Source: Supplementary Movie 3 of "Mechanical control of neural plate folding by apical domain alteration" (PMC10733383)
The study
The authors examine the apical (outer) surfaces of superficial cells in Xenopus laevis embryos during neural plate folding. They combine fixed embryos, computer models of epithelia, and live imaging of gastrula ectoderm, including ectoderm made to express Lmo7, a myosin II-interacting protein.

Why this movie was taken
By caption and file order, it is the control for the Lmo7 live imaging. RNA for 3xGFP-ZO1 (150 pg), used to outline the cells, was injected into four animal blastomeres at the 4-cell stage for uniform expression. Stage 11 ectoderm is seen from the animal side on a fluorescence stereomicroscope; a single greyscale panel shows GFP. The printed clock runs from 00:00 to 04:00, read as hours:minutes; 25 frames imply about 10 min per frame. The supplement instead gives 8 min intervals and 3 h 36 min for this movie; the clock fits its entry for Movie 2 (GFP-Lmo7, 100 pg), so a swap cannot be excluded. No scale bar is seen in the two frames checked.

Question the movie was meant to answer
How does the apical surface area of individual ectoderm cells behave over several hours?

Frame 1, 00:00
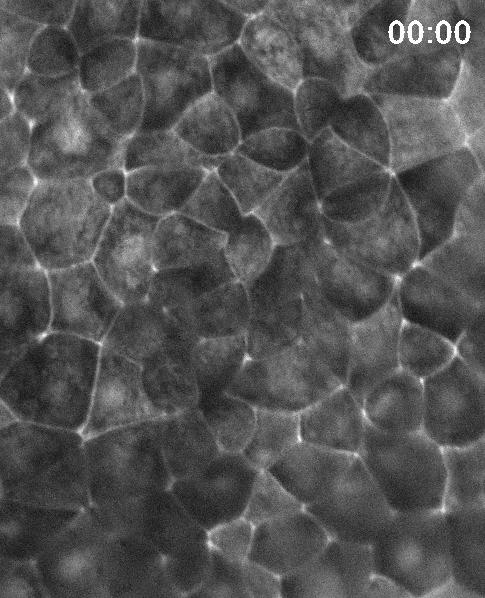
This is the superficial ectoderm of a gastrulating frog embryo, a single epithelial layer whose apical faces form the embryo's outer surface. Tight junctions seal neighbouring cells near the apical edge, where ZO-1 links them to actin; 3xGFP-ZO1 therefore traces each apical outline. In this tissue, known forces on that outline include actomyosin tension within each cell, pulling by neighbours, and the spreading of the ectoderm during epiboly. Cell division also splits apical surface between daughters. Without added Lmo7, the movie asks whether individual cells hold, gain or lose apical area over hours under these ordinary forces.

At the start the sheet is continuous but uneven: very small apical faces sit directly against neighbours several times larger. One tiny cell has about one-sixth the face of the hexagonal cell beside it. One frame cannot say whether the small cells are constricting, recently divided or simply born small. ZO-1 is strongest at many vertices, where three or more cells meet and junctional material concentrates. Some junctions are straight, which suggests tension, while others bow into a neighbour, suggesting unequal tension or pressure across them. Many cells have a bright centre, bar-shaped in one rounded close-up cell; this is probably light from the nucleus or deeper cytoplasm, since no spindle is labelled here. A two-lobed, pinched pair elsewhere is more plausibly a cell in division. Faint borders elsewhere may only be out of focus.

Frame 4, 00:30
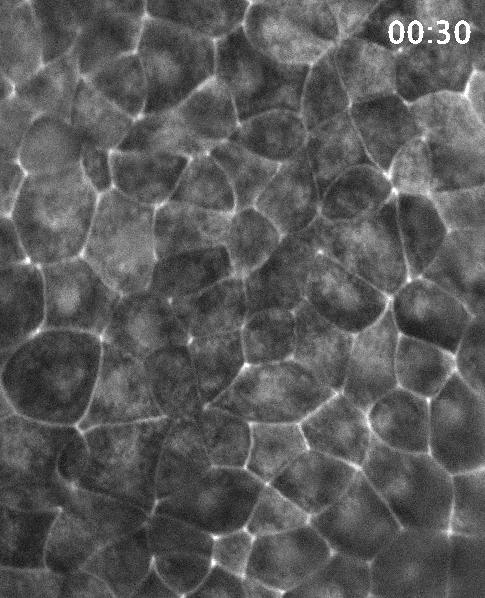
The ectoderm is still proliferating, and division accounts for the clearest changes in apical area so far. The paired cells that formed a pinched, two-lobed outline at 00:00 were probably finishing cytokinesis: by 00:10 they are two rounded faces, and by 00:30 they have become angular, pulled into shape by their surroundings. Their mutual contact stays narrow, with neighbours wedged in on either side of it. Nearby, a large cell is replaced within about 10 minutes by two smaller faces, most likely daughters. That is a partition of apical surface, too quick and too discrete to be gradual constriction. A large bright-centred cell next to the tiny one also appears to be cleaving at 00:30, with one lobe already rounded.

Undivided cells behave variably, but none shrinks clearly. The tiny cell beside the large hexagonal one lengthens toward that new cleft with little change in area, probably pulled through its junctions by the furrow. Another small, pale cell lower in the sheet gains perhaps a quarter in area. Small size therefore does not by itself mark a cell as constricting. ZO-1 borders near the centre are clearer now, but sharper focus could explain that as well as new junctions.

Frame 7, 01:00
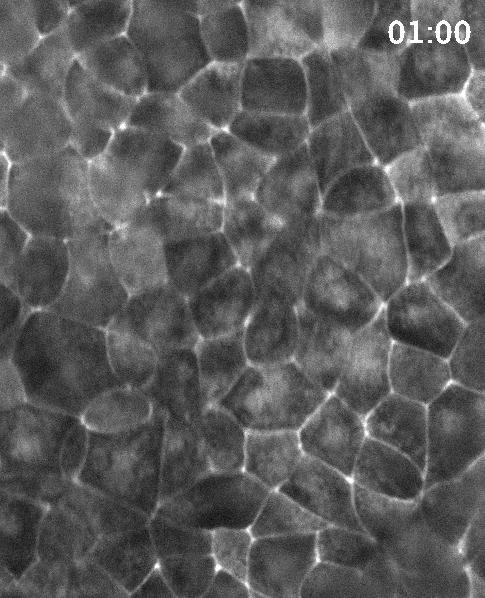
The ectoderm continues to divide, so much of the new loss of apical area per cell is still partitioning of surface between daughters. Near one edge of the view, a large cell fills out, pinches into two unequal, stepped lobes by 00:50, and by 01:00 shows two separate faces, one nearly square. On the opposite side of the sheet, a tall four-sided cell keeps its shape until 00:50, then gives way within 10 minutes to a rounded face above a lens-shaped one, probably its daughters. In the close-up, a large dark cell that darkened by 00:50 also seems to divide: a lens-shaped face, probably one daughter, lies against the rounded cell at 01:00, while its likely sister is out of focus. The rounded cell itself stays whole; the curved border between it and the lens is its old junction. The tall four-sided cell splits across its long axis, as frog ectoderm cells generally do, following a shape axis set by their multicellular junctions (PMC6381790).

Several small cells low in the sheet persist with little area change, so there is no sign of sustained, tissue-wide constriction. Temporary fading of borders near the close-up is mainly defocus, not junction loss.

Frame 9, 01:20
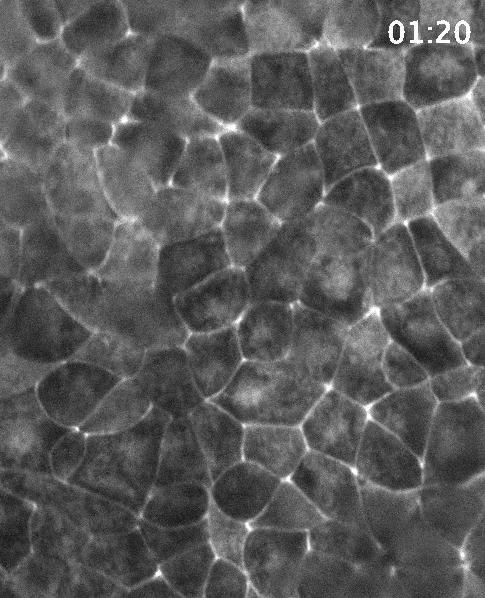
At least four cells divide in this interval, so partition of apical surface still dominates the loss of area per cell. A large, dark hexagonal cell (not the one beside the tiny cell at the start) pinches deeply by 01:10 and is two rounded faces by 01:20. A dark, lens-shaped cell lower in the sheet is already two rounded faces by 01:10. In the close-up a smaller four-sided cell splits, and just above the close-up a broad pale cell gives two faces, both within about 10 minutes.

Neighbours help set the daughters' shapes. Pale cells wedge into the hexagonal cell's cleft from both sides, and neighbours of the four-sided cell come to a point at its cleft, leaving sisters only a narrow contact. The furrow's contractile ring probably draws attached neighbours inward through their junctions, keeping the sheet sealed. One wedge is the recently formed rounded daughter beside the hexagonal cell; its lens-shaped sister is reshaped into a tilted spindle.

In the close-up, the curved junction between the undivided rounded cell and its lens-shaped neighbour straightens by 01:10 to 01:20 and both become polygons, suggesting tension balances out within about 20 minutes. The large pale close-up cell and the bright-centred cell in mid-sheet stay undivided, so constriction is not general.

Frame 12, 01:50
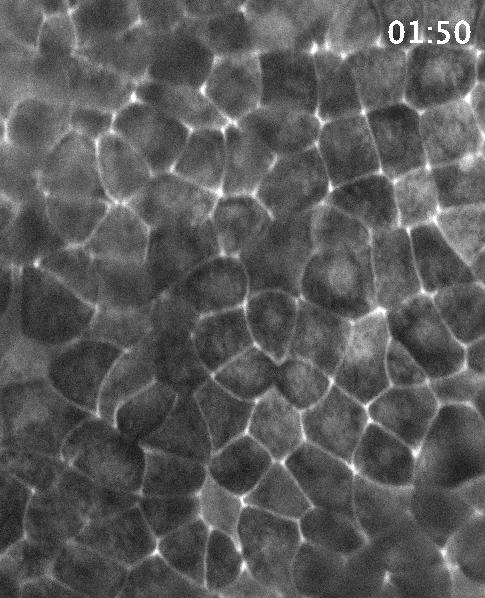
Division continues to split apical surface, now in two of the larger cells. The broad mid-sheet cell keeps its full outline through 01:40 while its bright centre spreads and fades, possibly as the nucleus breaks down on entering mitosis. By 01:50 it is a pinched pair of rounded lobes. A large cell lower in the sheet is also still whole at 01:40 and cleft into two unequal faces at 01:50. Mitotic preparation is therefore slow, whereas the apical split takes under about 10 minutes.

At the mid-sheet division, neighbours on opposite sides are drawn to points at the furrow, and the formerly flat edge of the one below becomes a peak. This supports the furrow pulling through junctions that stay attached.

Between these divisions, a round cell and its oval neighbour, possibly sisters, become straight-sided polygons, as earlier daughters did. Several non-dividing cells, including a bright-centred one higher up, show no sustained shrinkage.

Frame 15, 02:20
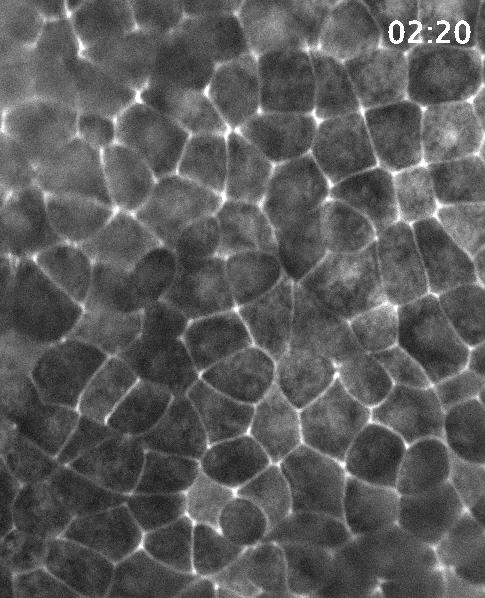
Division remains the main way cells lose apical area, and it is recurring in scattered cells rather than as one synchronous wave. A large dark cell in the close-up becomes two faces by 02:00. The tall, bright cell nearby is whole at 02:00 but by 02:10 is a small upper face and a rounder lower one. Low in the sheet, a bright-centred cell broadens by 02:10, then gives a round face and a flatter one by 02:20; the round daughter pushes a curved dent into its neighbour. Two dark, blurred mid-sheet cells also appear to split, though poor focus makes their parentage less certain.

The mid-sheet pair pinched at 01:50 has closed its gap by 02:00 and now meets at a visible ZO-1 border. That sister junction stays short through 02:20, no longer than the waist at 01:50, because the neighbours above and below keep their points. Cytokinesis therefore ends with the wedged-in neighbours still holding the cleft edges, probably because their junctions with the daughters remain attached. Meanwhile the large bright-centred cell above stays broad, its centre becoming diffuse, possibly before mitosis. The small four-sided cell near the upper side also keeps its area, so there is still no general constriction.

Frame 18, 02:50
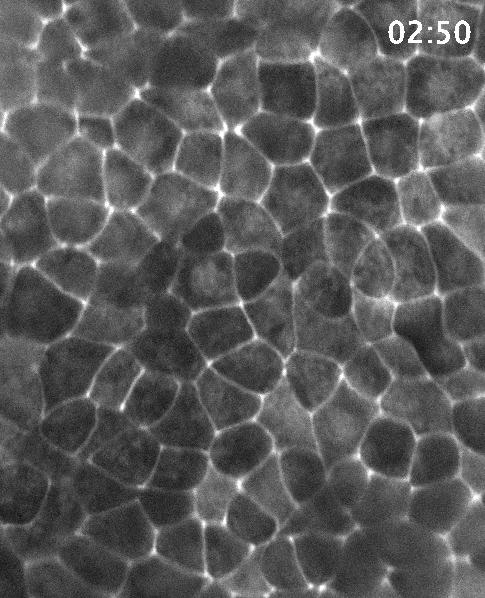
Three large cells are dividing at different times, so apical area is still lost mostly by being split between daughters. The large bright-centred cell whose nucleus looked diffuse at 02:20 is whole at 02:30, cleft by 02:40 and two rounded faces by 02:50, which supports reading that diffuse stage as entry into mitosis. In the lower part of the close-up, another cell rounds its upper edge by 02:30, probably mitotic rounding, and is two lobes by 02:40. Between these two divisions, a large dark cell is still whole at 02:40 and pinched into a dumbbell at 02:50, caught in mid-cleavage.

The neighbour above the lower division is drawn down into a long point within the cleft and still holds it at 02:50. Its shape therefore changes without dividing, probably because junctions transmit the furrow's pull. The mid-sheet sisters formed at 01:50 still share only a short junction between their neighbours' points, an hour after cleavage. The round daughter low in the sheet becomes angular and its neighbour's dent flattens, fitting relaxation after cytokinesis. The small four-sided cell near the upper side changes shape slightly while its area stays steady, so general constriction remains absent.

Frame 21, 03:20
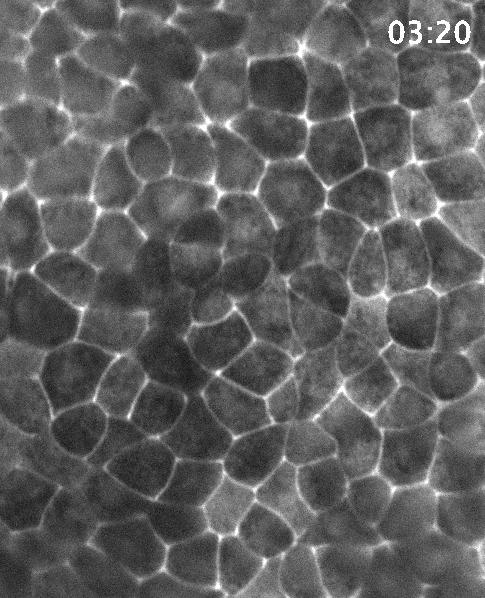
Apical area is still being lost mainly through division. The dumbbell cell has separated into two rounded daughters by 03:00, and the broad cell just below it has also cleaved by then. By 03:10 a pale cell in the lower sheet splits unequally into a small and a larger face, and a large grey cell near the top of the close-up is caught pinched between two lobes, which are separate faces by 03:20. Also by 03:20 the bright-centred mid-sheet cell and a large, poorly focused cell toward the upper side each give two faces. The mid-sheet nucleus turns diffuse shortly before its cell splits, again fitting mitotic entry.

Neighbours deform with each cleft. Cells on both sides of the pale pair taper toward its narrow contact, as expected if furrow tension reaches them through intact junctions. The small four-sided cell near the upper division, steady until 03:10, is stretched into a wedge pointing at the new cleft, and its face nearly doubles in area within 10 minutes; if its blurred far edge is read correctly, this is passive expansion.

The dumbbell's upper daughter is already straighter-sided, while its sister stays round, so shape recovery differs between sisters. The dark, square-faced cell near the top holds its area, arguing against general constriction.

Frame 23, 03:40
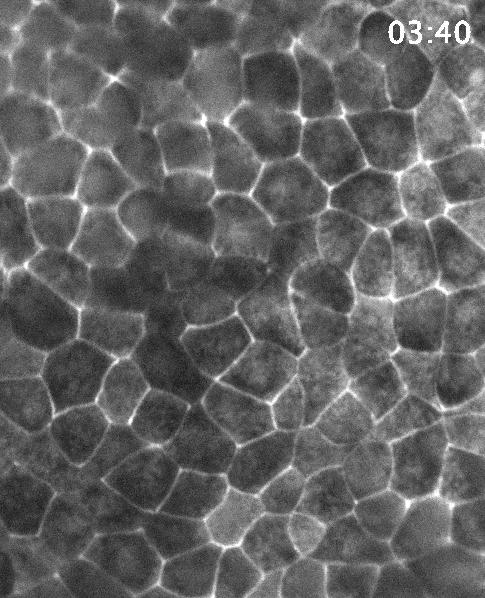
Division still drives the loss of area per cell, with at least four cells splitting within 20 minutes. In the close-up, a tall cell is two faces by 03:30. The slanted pale cell below it is still whole then, but by 03:40 has become two small, unequal daughters that meet almost at a point. At the opposite edge of the sheet, a wide cell is caught as a pinched dumbbell at 03:30 and is two faces by 03:40. The bright-centred cell just above the mid-sheet pair loses its distinct centre by 03:30 and appears split at 03:40, though this area is poorly focused.

At the dumbbell, the pale cell below is drawn into a long peak between the daughters and keeps it after the waist is gone, so its reshaping outlasts the pinch.

Older daughters keep relaxing: the round face in the close-up, probably the dumbbell sister that lagged at 03:20, is now angular, so its recovery was only slower. The dark square-faced cell and a nearby six-sided cell, distinct from the hexagonal cell that divided at 01:20, keep their area, so these undivided cells still show no constriction.

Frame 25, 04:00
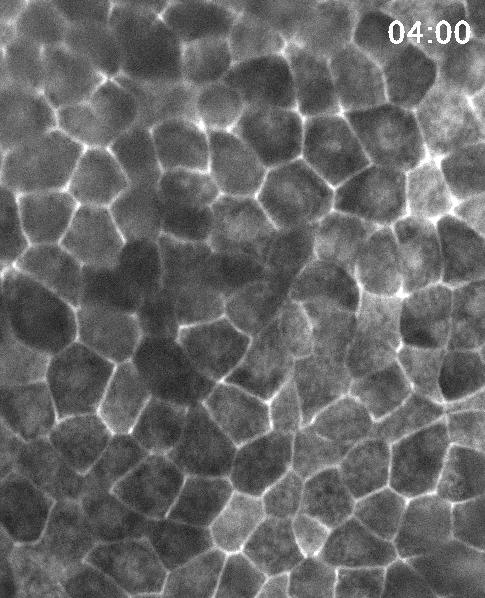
The ectoderm is still dividing as the movie ends, with two more large cells splitting their apical surface within about 10 minutes. By 03:50 the tall pale cell near the square-faced one gives two small faces, and a pale mid-sheet cell splits into well-separated faces. Neighbours enter both clefts: the dark square-faced cell grows a sideways point between the first pair of daughters, and the cell below the mid-sheet pair stretches into a long peak. Both keep these points at 04:00, probably because attached junctions still hold them at the cleft.

The six-sided cell in the upper sheet still holds its area. The smaller daughter of the slanted pale cell sharpens from rounded to angular without a clear change in area, so it is reshaped rather than constricting.

Over four hours, therefore, apical area falls mostly by partition at division, while undivided cells hold area, are passively reshaped, or even expand: the small pale cell low in the sheet reaches about twice the face it had at 00:00. This is the ordinary behaviour against which any Lmo7 effect can be judged, though only a few faces could be traced and blurred regions remain uncertain.

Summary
The superficial ectoderm of the gastrula is a sealed epithelium whose apical outlines are set by junctional tension, neighbours and division. 3xGFP-ZO1 marks these outlines. At 00:00, tiny faces lie beside much larger ones. Over four hours, scattered cells divide without an obvious synchronous wave, and each division partitions one apical face within about 10 minutes. Examples are a large dark hexagonal cell (01:10 to 01:20), the broad mid-sheet cell (01:50), the dumbbell cell (02:50 to 03:00) and the tall and pale cells at 03:30 to 03:50.

Neighbours attached at the cleft are drawn to points, probably because junctions transmit the furrow's pull. Daughters start rounded, then become straight-sided polygons over roughly 20 to 40 minutes. Their outlines recover faster than their shared junction: the mid-sheet sisters of 01:50 still share only a short contact at 03:20. The tissue remains continuous where it is in focus. In the close-up field, roughly 16 faces at 00:10 become about 27 at 04:00, so mean apical area falls by about 40%.

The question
The movie answers the question largely, for the cells that can be followed. Individual apical faces lose area in abrupt steps at division, as before and after 01:10 to 01:20 and 02:40 to 03:00. Between divisions, traced cells hold or gain area. A dark square-faced cell (01:00 to 04:00) and a six-sided cell (02:40 to 04:00) vary by about 10 to 15%, close to tracing error. A small pale cell low in the sheet roughly doubles in four hours. The tiny cell of 00:00 is probably the small four-sided cell seen later; it stays tiny but steady until 03:10, then about doubles when a neighbour divides. I saw no sustained constriction of an undivided cell.

The paper's companion movie labelled GFP-Lmo7 differs: there, individual undivided cells shrink steadily over 3 h 36 min, one to about half its area with brightened borders. This fits the file labels. That movie has 28 frames and an 8 min clock, this one 25 frames and a 10 min clock, so the supplement appears to have exchanged the two timing entries; the printed clocks can be trusted. The two movies carry different GFP fusions, so they are not a strictly matched pair.

Only a few faces were traced, tissue drifted and focus varied, so slow or modest constriction elsewhere could be missed.

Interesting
First, the largest faces of 00:00 have disappeared by division, whereas several small cells never divide and some grow. Larger cells may divide sooner, evening out the sheet. In stage 10 frog ectoderm, dividing cells are about 23% larger than average, and division rate tracks mechanical stress (PMC6381790). Confidence is moderate for the trend and low for the cause here. Tracking area against time to division, with and without cell-cycle block, would test it.

Second, neighbours' peaks outlast the visible pinch, by 10 minutes or more (03:30 to 04:00) and in the mid-sheet pair by about 90 minutes (01:50 to 03:20). Adhesion to the neighbours may keep the sister junction short. In earlier frog embryos, tension on cadherin did not measurably rise during cytokinesis (PMC5361196), so a peak need not mean strong pulling. I am confident of the shapes, less so of the mechanism. Imaging myosin and cadherin while cutting junctions by laser would test it.

Third, bright cell centres become diffuse before several divisions (01:40, 02:20, 03:10). This may report nuclear envelope breakdown, but pigment movement, changing cell height or focus could also explain it. Confidence is moderate; a nuclear-localised red reporter with histone marking, imaged confocally, would test it.

